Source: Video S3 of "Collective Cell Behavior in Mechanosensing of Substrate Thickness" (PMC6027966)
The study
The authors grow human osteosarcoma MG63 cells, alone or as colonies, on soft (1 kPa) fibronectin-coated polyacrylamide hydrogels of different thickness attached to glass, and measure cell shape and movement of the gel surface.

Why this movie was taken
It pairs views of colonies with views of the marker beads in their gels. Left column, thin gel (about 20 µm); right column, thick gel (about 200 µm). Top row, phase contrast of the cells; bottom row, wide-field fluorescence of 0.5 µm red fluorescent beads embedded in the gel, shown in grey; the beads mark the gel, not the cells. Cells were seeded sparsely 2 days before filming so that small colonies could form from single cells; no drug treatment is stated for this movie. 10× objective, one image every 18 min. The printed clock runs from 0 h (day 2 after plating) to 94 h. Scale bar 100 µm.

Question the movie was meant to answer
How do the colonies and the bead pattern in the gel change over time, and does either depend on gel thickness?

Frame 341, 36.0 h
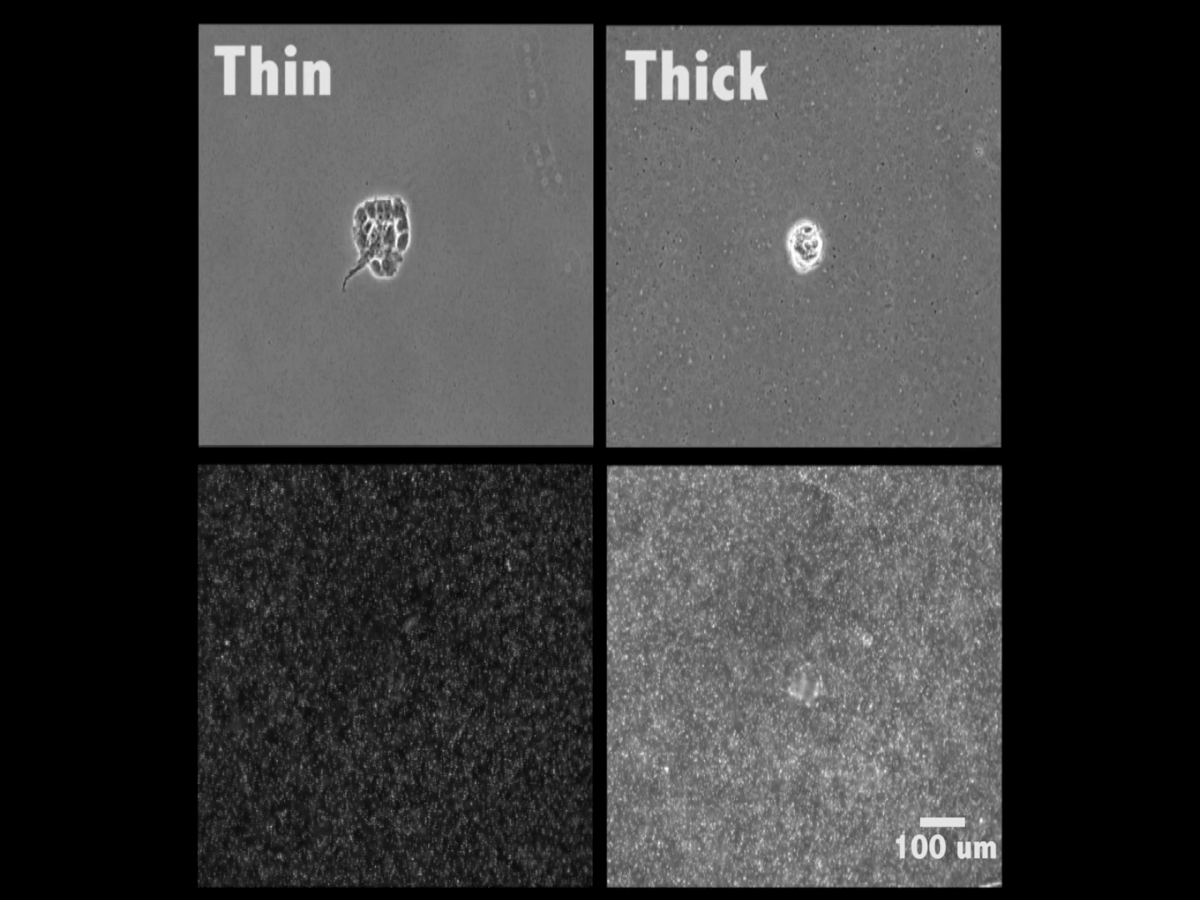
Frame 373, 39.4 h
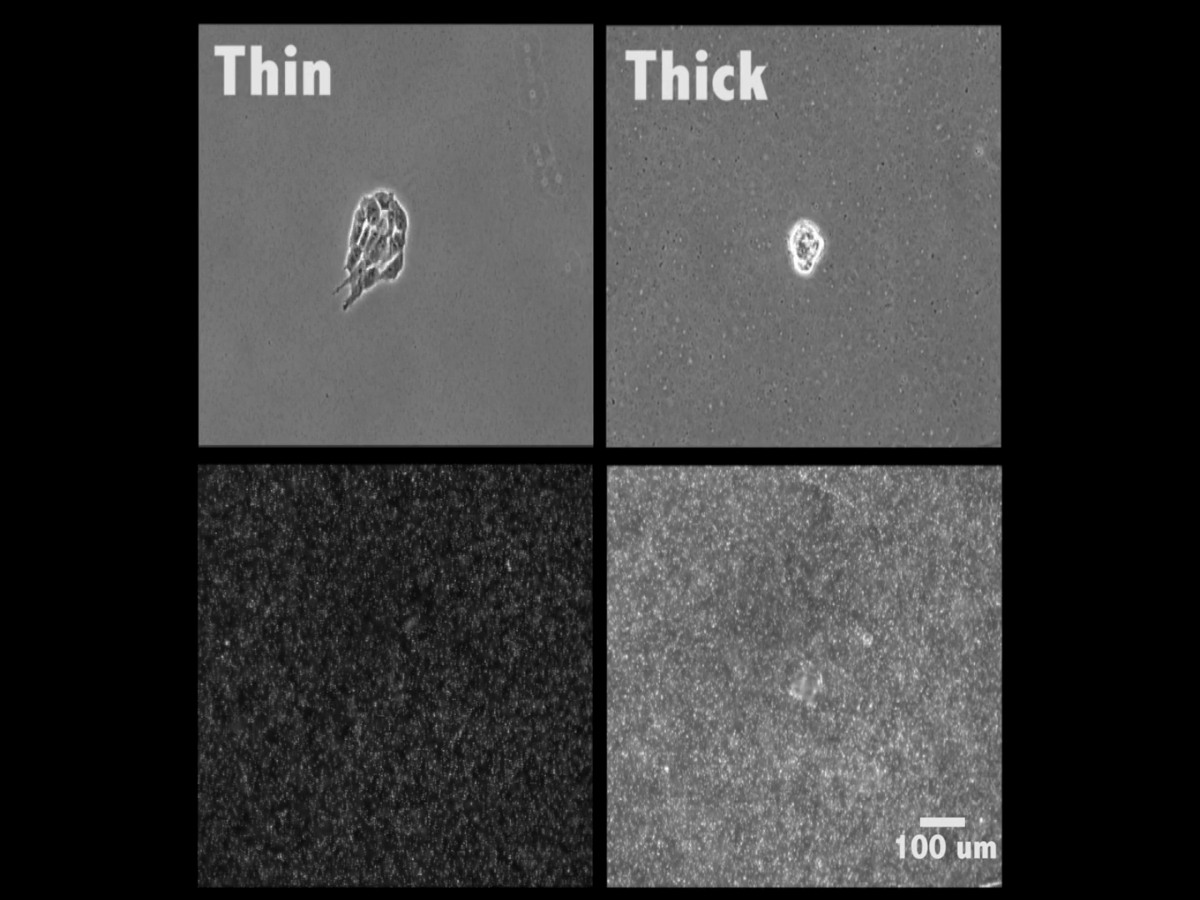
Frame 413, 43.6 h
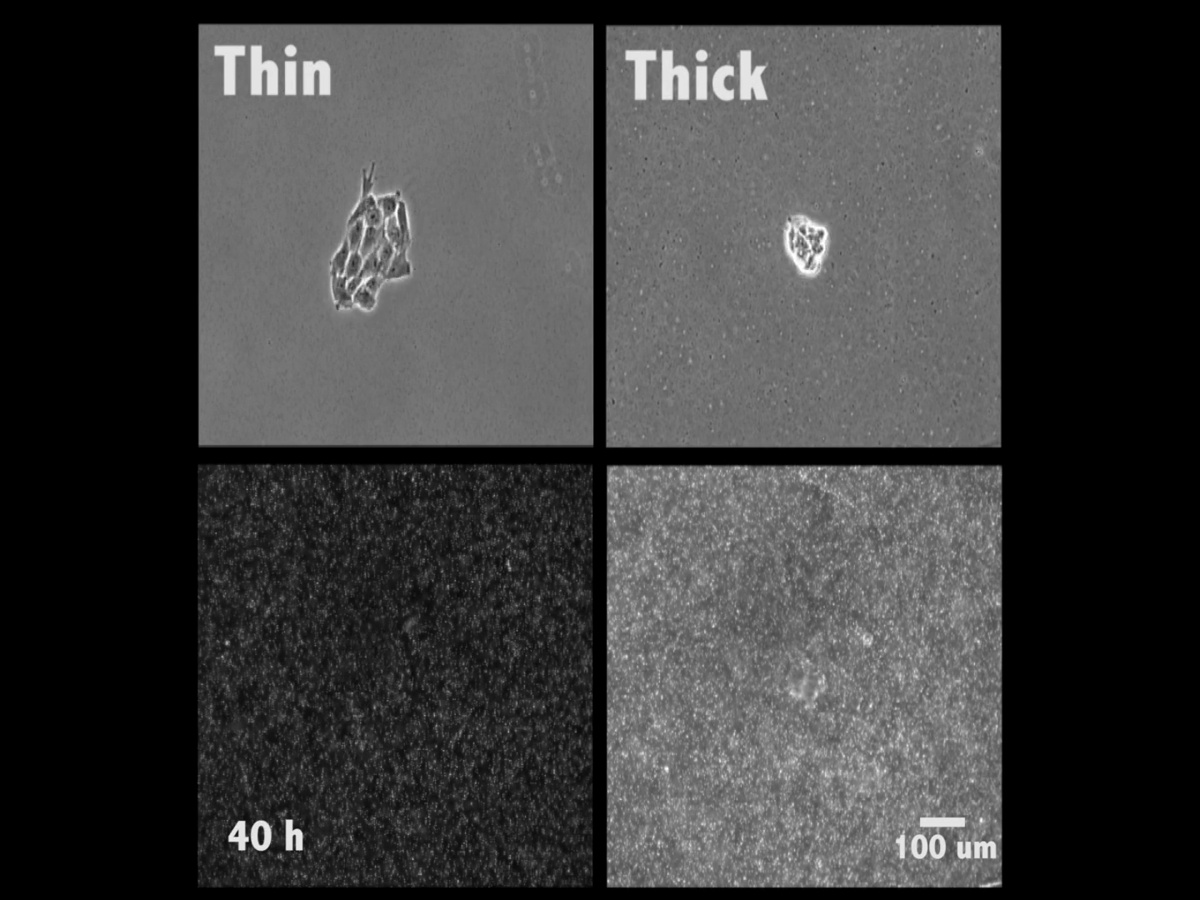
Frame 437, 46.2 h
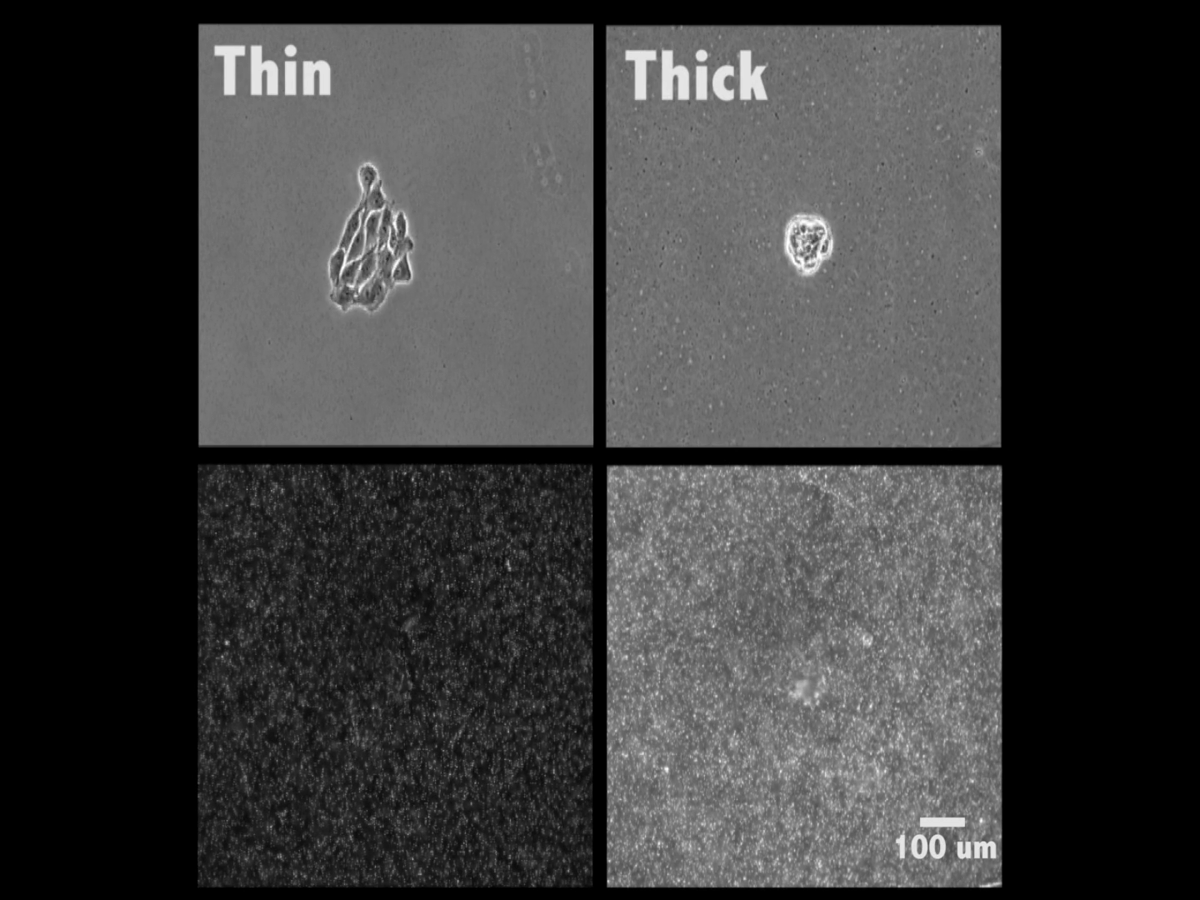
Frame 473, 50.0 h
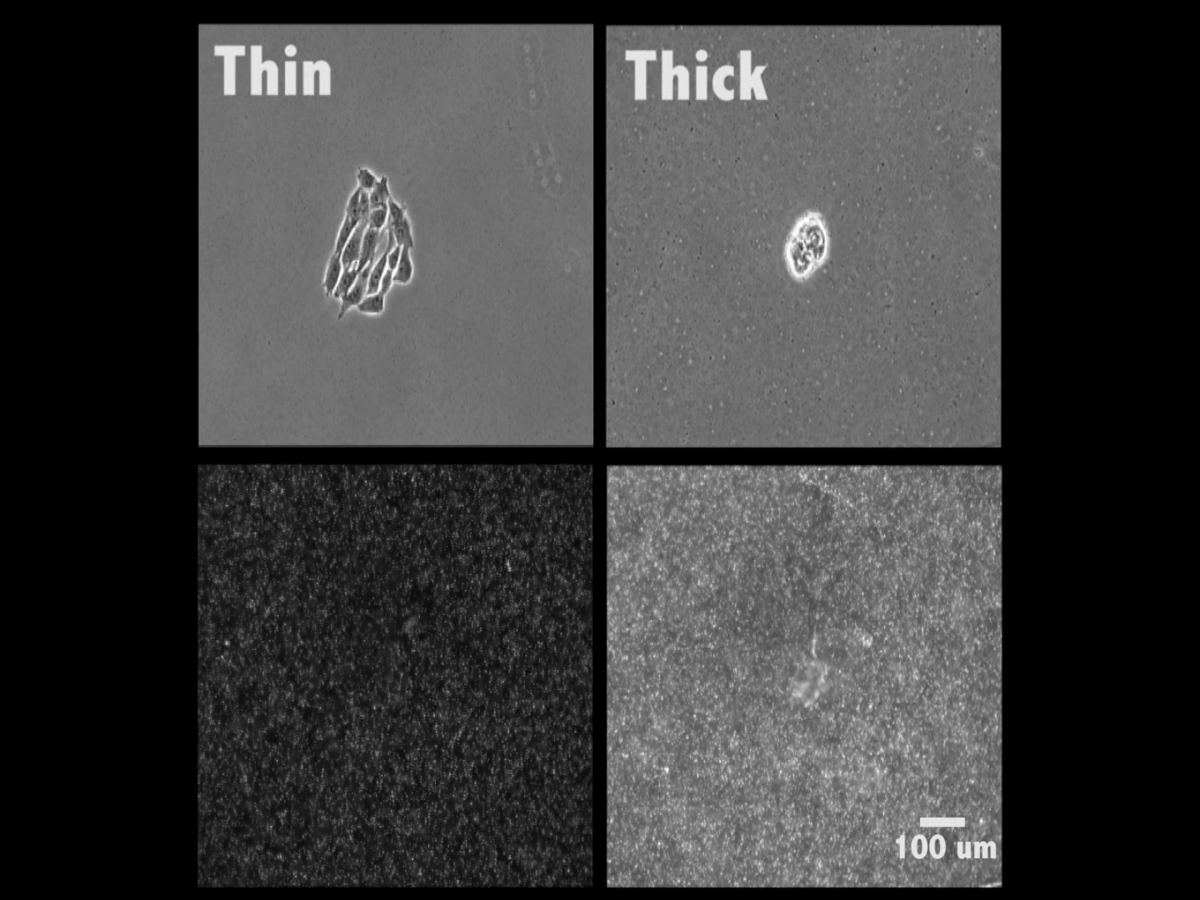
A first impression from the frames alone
Spreading may start at a colony size that rises with gel thickness. The thin-gel colony starts lasting outreach at about 130-140 µm and roughly twelve outlines (33-36 h). The thick-gel colony passes that width while still piled and withdraws its outreaches. It sends out several pointed edge cells only after about 91 h, at roughly 165-190 µm, close to the nominal 200 µm gel thickness. Comparing the colonies at matched width rather than matched time partly removes the unequal start. Elastic theory says the depth of gel probed grows with the width of the contracting area, so a thickness-dependent size threshold is plausible. This is one onset per gel, so it is a hypothesis.

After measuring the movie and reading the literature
Claimed size threshold for colony spreading fails checks
In this movie a tumour-cell colony on a thin soft gel flattens earlier than one on a thick gel, but when one rule for outreach is applied to both gels the thick-gel colony first reaches out at a smaller size, not a larger one, in both thin-thick pairs measured, so the claimed size threshold is not supported.

Tests that the claim needs came out against it or cannot be run. A common rule for outreach on both gels came out against it: 0 of 2 thin-thick pairs show the larger onset on thick gel. Following the thick colony beyond 94 h, counting cells in the pile and measuring local gel thickness cannot be done from these files.

What is seen. The thin-gel colony puts out a process at frame 317, keeps it about 6 h, then flattens. The thick-gel colony reaches the same equivalent diameter at about 65-71 h while still piled, and has several pointed edge cells from frame 861. So the first reader's description of these two colonies is largely right.

What fails is the word onset. The thick colony already had arms or knobs from about 52 to 62 h, which were absorbed by frame 621. They lasted longer than the thin colony's first process and about three times longer than the final points are watched. With one outline rule, the first sustained outreach comes at 169 um on thin and 145 um on thick gel in this movie, and at 193 and 129 um in Video S6. The rule's length cut was set after seeing the runs, and by eye the S6 thin colony is pointed somewhat earlier, but neither changes the order. S6 is a weaker witness, because its thick bead panel is a magnified copy of this movie's. A thin-gel colony of about seven cells in Video S2 is spread from the start.

The resemblance to the 200 um gel is also unsafe. Video S4 shows the same colonies with a bar implying widths 1.34 times smaller, and Video S1 points the same way.

One fact favours the reader: thin outreach led to flattening of the whole colony, and early thick arms did not. That is the paper's own result, that thin colonies spread and thick ones stay compact while extending and retracting pseudopodia (Figs 3, 6). Fig. 4D shows greater displacement on thick gel in all five matched-size bins, up to about 138 um diameter. The Discussion already predicts that depth sensing may scale with colony size and names micropatterning as the test. Mechanism is untested here. Verdict: two colonies correctly described, a threshold not supported, an idea already in print.

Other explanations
1. Width threshold rising with thickness (about 6%). FOR: order of whole-colony flattening in S3; theory cited by the paper. AGAINST: 0 of 2 pairs under a common rule; about 7-cell thin colony spread at 0 h (mmc3); late thick points censored. Caveat: S6's thick bead panel is a magnified copy of S3's, so the thickness of its phase colony rests on the label.
2. Thickness shifts spreading at every size, with no threshold (about 50%, overlaps the best explanation). FOR: Fig. 1E, Fig. S4B, Fig. 4D. AGAINST: the paper says colonies look similar at 0 h, and thin colonies go from dome to monolayer with size (Fig. 3A).
3. Cell number or clock time controls onset (about 15%). AGAINST a common clock: thin onset at 0 h, about 33 h and about 46-50 h in 3 thin colonies. Cell number cannot be counted in the piled colony.
4. Local gel thickness or coating variation (about 15%). FOR: thin gels 19.5 +/- 5 um and stated to be heterogeneous. AGAINST: nothing measurable in these fields.

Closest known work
Nearest opened: PMC6027966 (the source). Same: cells, gels, colony pairs, size-dependent depth sensing as a stated but untested prediction, matched-size displacement. Different: no onset width. What would be left as new is only an onset width that rises with thickness, and the data here go against it. PMC11444768 (opened at passages): stromal cells, thickness and density; its introduction cites the 2018 paper for scaling with colony size; no colony onset. Abstract only: PMC8786814 (finite monolayers on stiffness gradients), PMC13675283 (perceived stiffness versus thickness, single-cell model). Mertz 2012 seen only as a citation, not opened.

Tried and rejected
Process counter: finds the thin process at 337 but misses the late thick points; frames with >= 1 process: S3 thin 25 of 112, S3 thick 18 of 112, S6 thin 29 of 113, S6 thick 56 of 113. S3 alone therefore goes against 'more on thick'. Its S6 '>= 2 processes' dates (thick 361, thin 473) agree in order with a check, but by eye the thin S6 colony already has pointed ends at frame 441, so its onset may be about 77 px, nearer the thick value of 67 px; order unchanged. Outline rule on mmc2 thick: low solidity from frame 1 because the halo breaks the outline on this small colony, so rejected; mmc2 thin gives 122 um on its own bar. Bead-change area: printout cut off for S6, not used. Panel registration: S6 thick bead panel is S3's at 1.32-1.34 times (0.91, 0.87, 0.79 under the colony at matched times; 0.25 mismatched; flipped control 0.12), while the phase colonies differ; S6 phase background failed to register to S3 (0.19; 0.55 edge-driven). Not run: persistence of the 91-94 h points (film ends), cell number in the piled colony, gel thickness in these fields, more than 2 pairs. Searches (28, 29, 33, 34, 39) found no onset-size experiment; they cover open titles and abstracts only.

